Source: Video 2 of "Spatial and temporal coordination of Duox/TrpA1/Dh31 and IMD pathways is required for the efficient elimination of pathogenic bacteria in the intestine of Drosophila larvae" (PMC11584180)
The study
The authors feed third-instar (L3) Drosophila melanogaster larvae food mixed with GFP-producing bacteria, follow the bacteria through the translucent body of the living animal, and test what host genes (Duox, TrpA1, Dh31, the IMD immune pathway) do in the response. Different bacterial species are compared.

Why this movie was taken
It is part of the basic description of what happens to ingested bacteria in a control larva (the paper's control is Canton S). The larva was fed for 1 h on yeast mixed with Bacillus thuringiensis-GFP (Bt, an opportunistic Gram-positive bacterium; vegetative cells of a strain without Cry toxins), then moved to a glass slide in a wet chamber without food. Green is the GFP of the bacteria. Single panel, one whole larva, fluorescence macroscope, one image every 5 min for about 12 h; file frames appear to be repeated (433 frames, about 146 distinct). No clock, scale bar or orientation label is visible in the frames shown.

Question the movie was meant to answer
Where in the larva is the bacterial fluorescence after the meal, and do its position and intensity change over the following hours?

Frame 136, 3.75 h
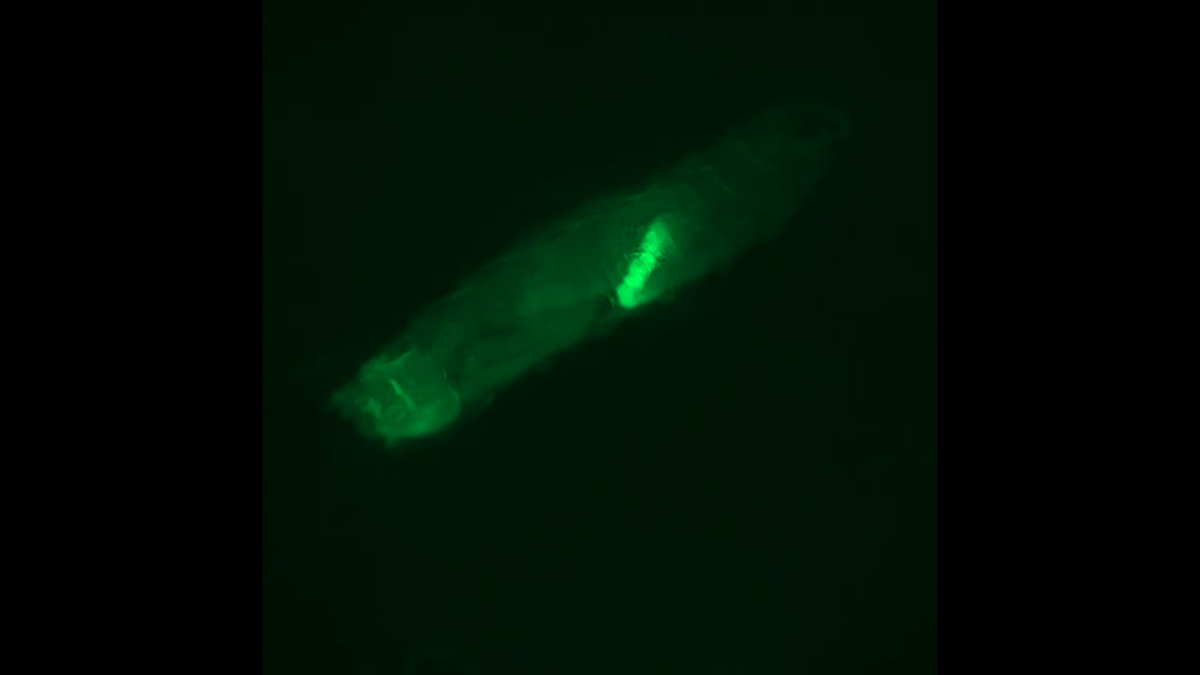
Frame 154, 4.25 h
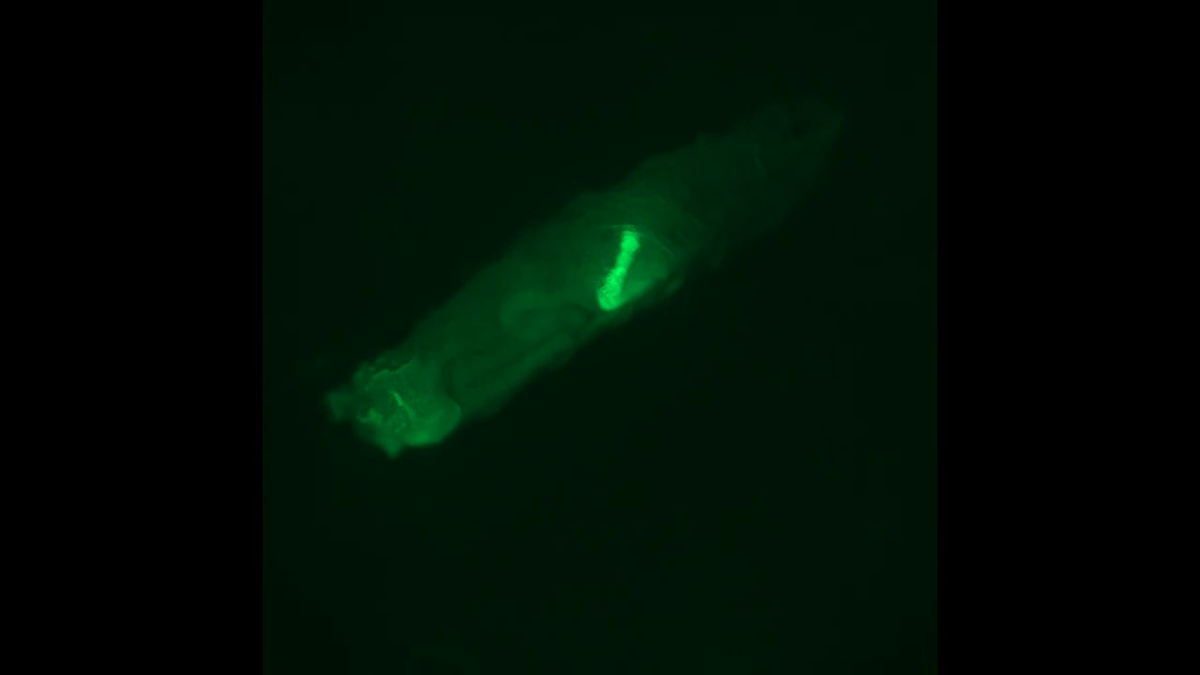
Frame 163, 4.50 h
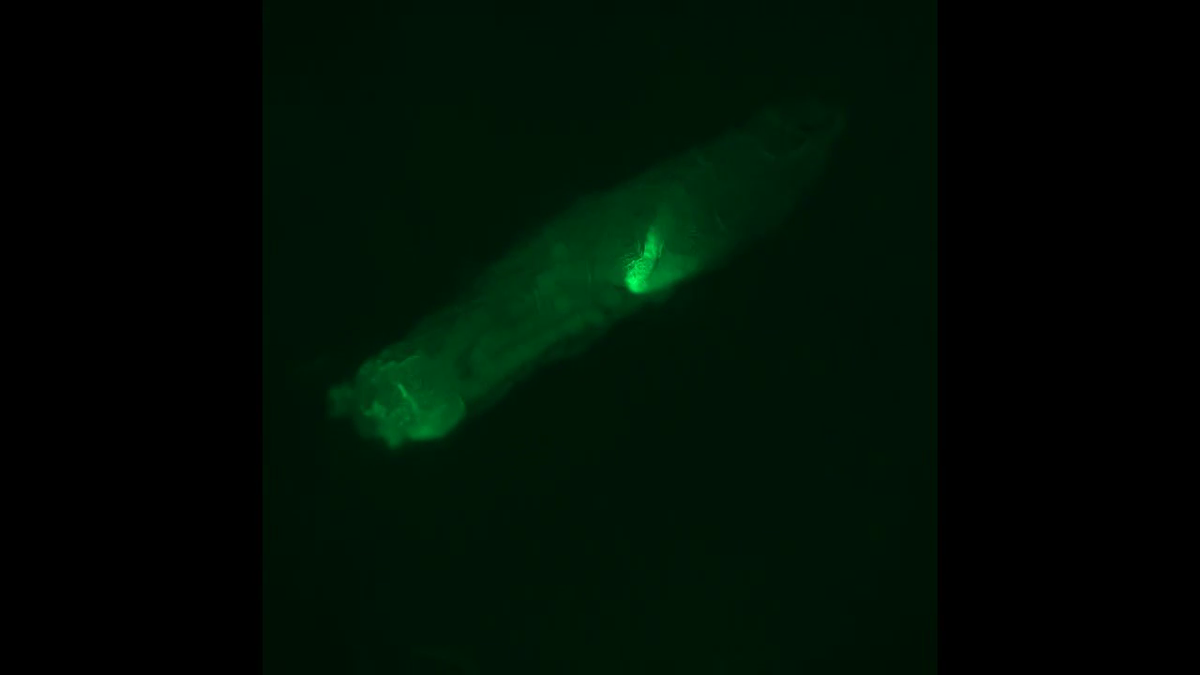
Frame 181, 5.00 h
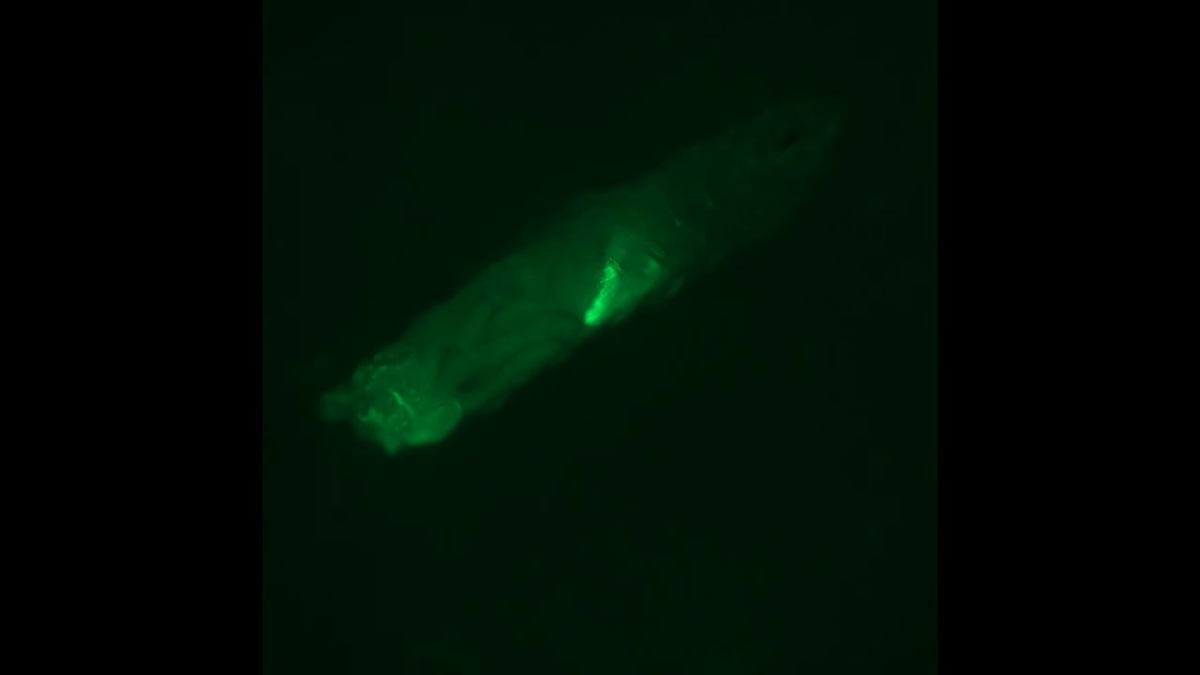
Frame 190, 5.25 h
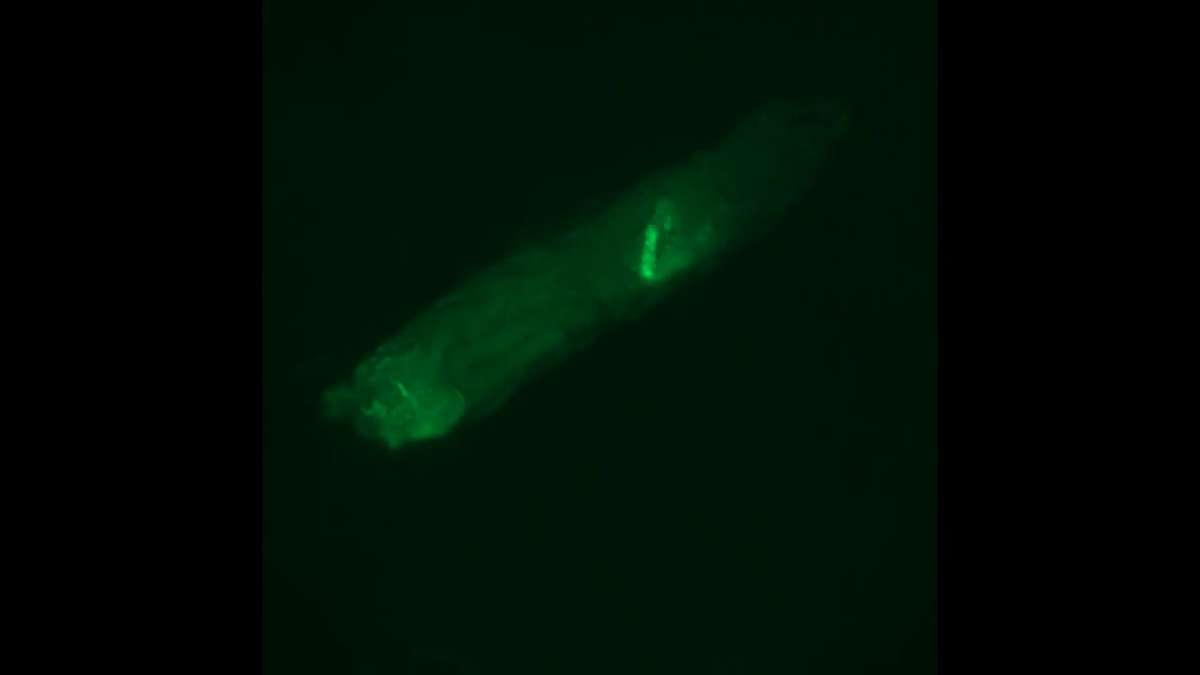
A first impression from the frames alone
GFP is lost in a headward-to-bend sequence after a long delay, leaving a narrow bright core inside a wider faint tube. Seen: the column stays near full signal until about 3.8 h, then dims and thins. At 4.44, 4.50, 5.00, 5.25 and 5.81 h a narrow bright rod continues headward as a wider, faint extension, and the last signal is close to the bend. No other region gains a comparable signal. Inference: the contents were not dimmed evenly. An agent entering from the headward side or from the epithelium (antimicrobial peptides, lysozyme or proteases crossing the peritrophic matrix) could advance as a front and leave a protected, densely packed core near the bend. Established: induced peptides must be made and secreted, which could explain the delay. Alternatives are bacteria draining from the headward end, tilting of the tube, or acid quenching, although acid coming from the middle midgut might be expected to act first at the bend. The onset here is also much later than in the study's dextran co-feeding larva described in the summary (GFP gone by about 1.3 h), so the timer may vary with dose or with the animal.

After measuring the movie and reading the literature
Trapped gut bacteria fade from the head side
In this one fly larva the trapped glowing bacteria first shift toward a bend in the gut and then lose their glow, last of all beside the bend, but only one of three other larvae that could be compared showed the same order, and what causes it was not tested.

What was not tested comes first. This larva has one colour, no inert tracer and no test of whether bacteria are alive, so the cause of the fading is inferred.

What is seen: after a one-hour meal, Bacillus fills one stretch of anterior midgut, a bright column ending at a sharp bend. Signal falls below half at 4.4 h 64-88 pixels headward of the bend, at 5.0 h at 56 pixels, at 5.7 h at 48 pixels and at about 6 h beside the bend, and the rod thins. Measured from the head tip the retreat goes the same way, with some back-and-forth, while body length hardly changes. A faint tube stays visible headward of the rod. The observation is confirmed in this one larva.

The front is less secure. The retreat begins before most of the loss: by 2.5 h the headmost zone has lost three quarters of its signal while the anterior total is about 0.9 and the zones near the bend have gained. The column moves tailward, and at 3.67 h a blob parts headward and rejoins five minutes later. This suggests the contents are shifting and packing toward the bend. From about 3.5 h the total collapses without a matching gain elsewhere.

Packing does not explain everything. From 3.5 to 4.5 h the 55-85 pixel zone drops from 0.72 to 0.20 while the bend zone also falls, from 1.36 to 1.10. The headward part was initially the brighter. So some loss is truly uneven, and a front or an agent entering from the sides remains possible.

Three other larvae allow comparison, and one shows the order: a PGRP-LC mutant that may be dying. An Ecc-fed control shrinks from both ends, and in a dextran-fed control the last bacterial signal lies headward. Neither wild-type comparison repeats it.

In that dextran larva, GFP disappears while dextran stays bright, so loss without emptying can occur. Colony counts support peptide-dependent killing, yet both Bt-fed immune mutants opened also dim, so dimming alone is not proof. One Ecc-fed Relish mutant stays bright for 12 h. The thin core has a plain counterpart in Fig. 6, where bacteria form a central string in a wider gut.

The paper prints these frames and reports the fading; the passages read do not mention the order. That dense cultures absorb peptide is known; a dense refuge here is possible but untested.

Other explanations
1. A killing agent advances from the headward end as a front. About 18%. For: ordered 50% times, uneven loss at 3.5-4.5 h that packing does not account for. Against: headward recession begins more than 1 h before most net loss; 2 of 3 comparable larvae do not show the order and the one that does is a PGRP-LC mutant; the Dpt reporter lights the whole looped segment with Bt at 3 h, not one end (Fig. 7-supp 3). Direct test (tracer plus viability stain in the same larva) cannot be run here.

2. An agent enters radially from the epithelium, giving a protected core but no lengthwise front. About 20%, compatible with (b). For: thinning, video 1 converging from both ends. Against: muscle squeezing or falling amount also thins a rod; blur limits width.

3. Drainage, headward or downstream. About 8%. For: frame 133 blob; in video 3 dextran passes beyond the bend while GFP persists upstream. Against: no region gains as the column dims. GFP lost on passing the bend would be invisible, so not excluded.

4. Acid quenching by backflow from the middle midgut. About 2%. Against: the bend end is last. Untested by any acid-stable reporter.

5. Tilt, focus, display or bleaching artefact. About 2%. Against: two anchors agree on direction, body length is stable, the faint headward tube stays in view, and one Relish mutant fed Ecc keeps its column for 12 h (pixels above 150: 4488 to 3930). That control is another species and larva, and the Relish mutant fed Bt dimmed (1676 to 441 by 4 h), so it is not decisive.

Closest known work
PMC11584180 (opened, source; nearest): same larva, same anterior GFP loss, AMP-based killing. Left as new: only the order along the column in this larva, the shift toward the bend, and the residual rod.

PMC6298785 (opened, passages): E. coli cells absorb LL37, so dense cultures leave survivors; a possible reason for a protected core, but in culture, another peptide, no gut and no spatial order.

PMC8514234 (not opened, listing): gut bacterial aggregates as living gels in larval zebrafish; lead only.

PMC4890030 (not opened, listing): acid generation in the Drosophila midgut; lead for the acid rival only.

Six searches showed no title or abstract reporting directional loss within a blocked bacterial column; this is a limited search.

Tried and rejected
A first kymograph had a stretched time axis because rows without signal were dropped; its image was discarded and redone. The green/red ratio in video 3 is unsafe at early frames because the animal moves between exposures (frame 37 misregistered); only later frames were used. Body shortening was tested and rejected. Video 1 is clipped along much of its column, so only its edges were read. Video 15 later brightens across the body and was not used for order. In video 12 the bend-side profile rises from 132 to 165 by 2 h, but its window includes brightening body tissue, so it is weak evidence for packing. An earlier argument that the headward end drops out first because it is thin was withdrawn: at baseline it was as wide and brighter than the bend. Tail brightening as the destination of lost bacteria was rejected because it comes before the loss.

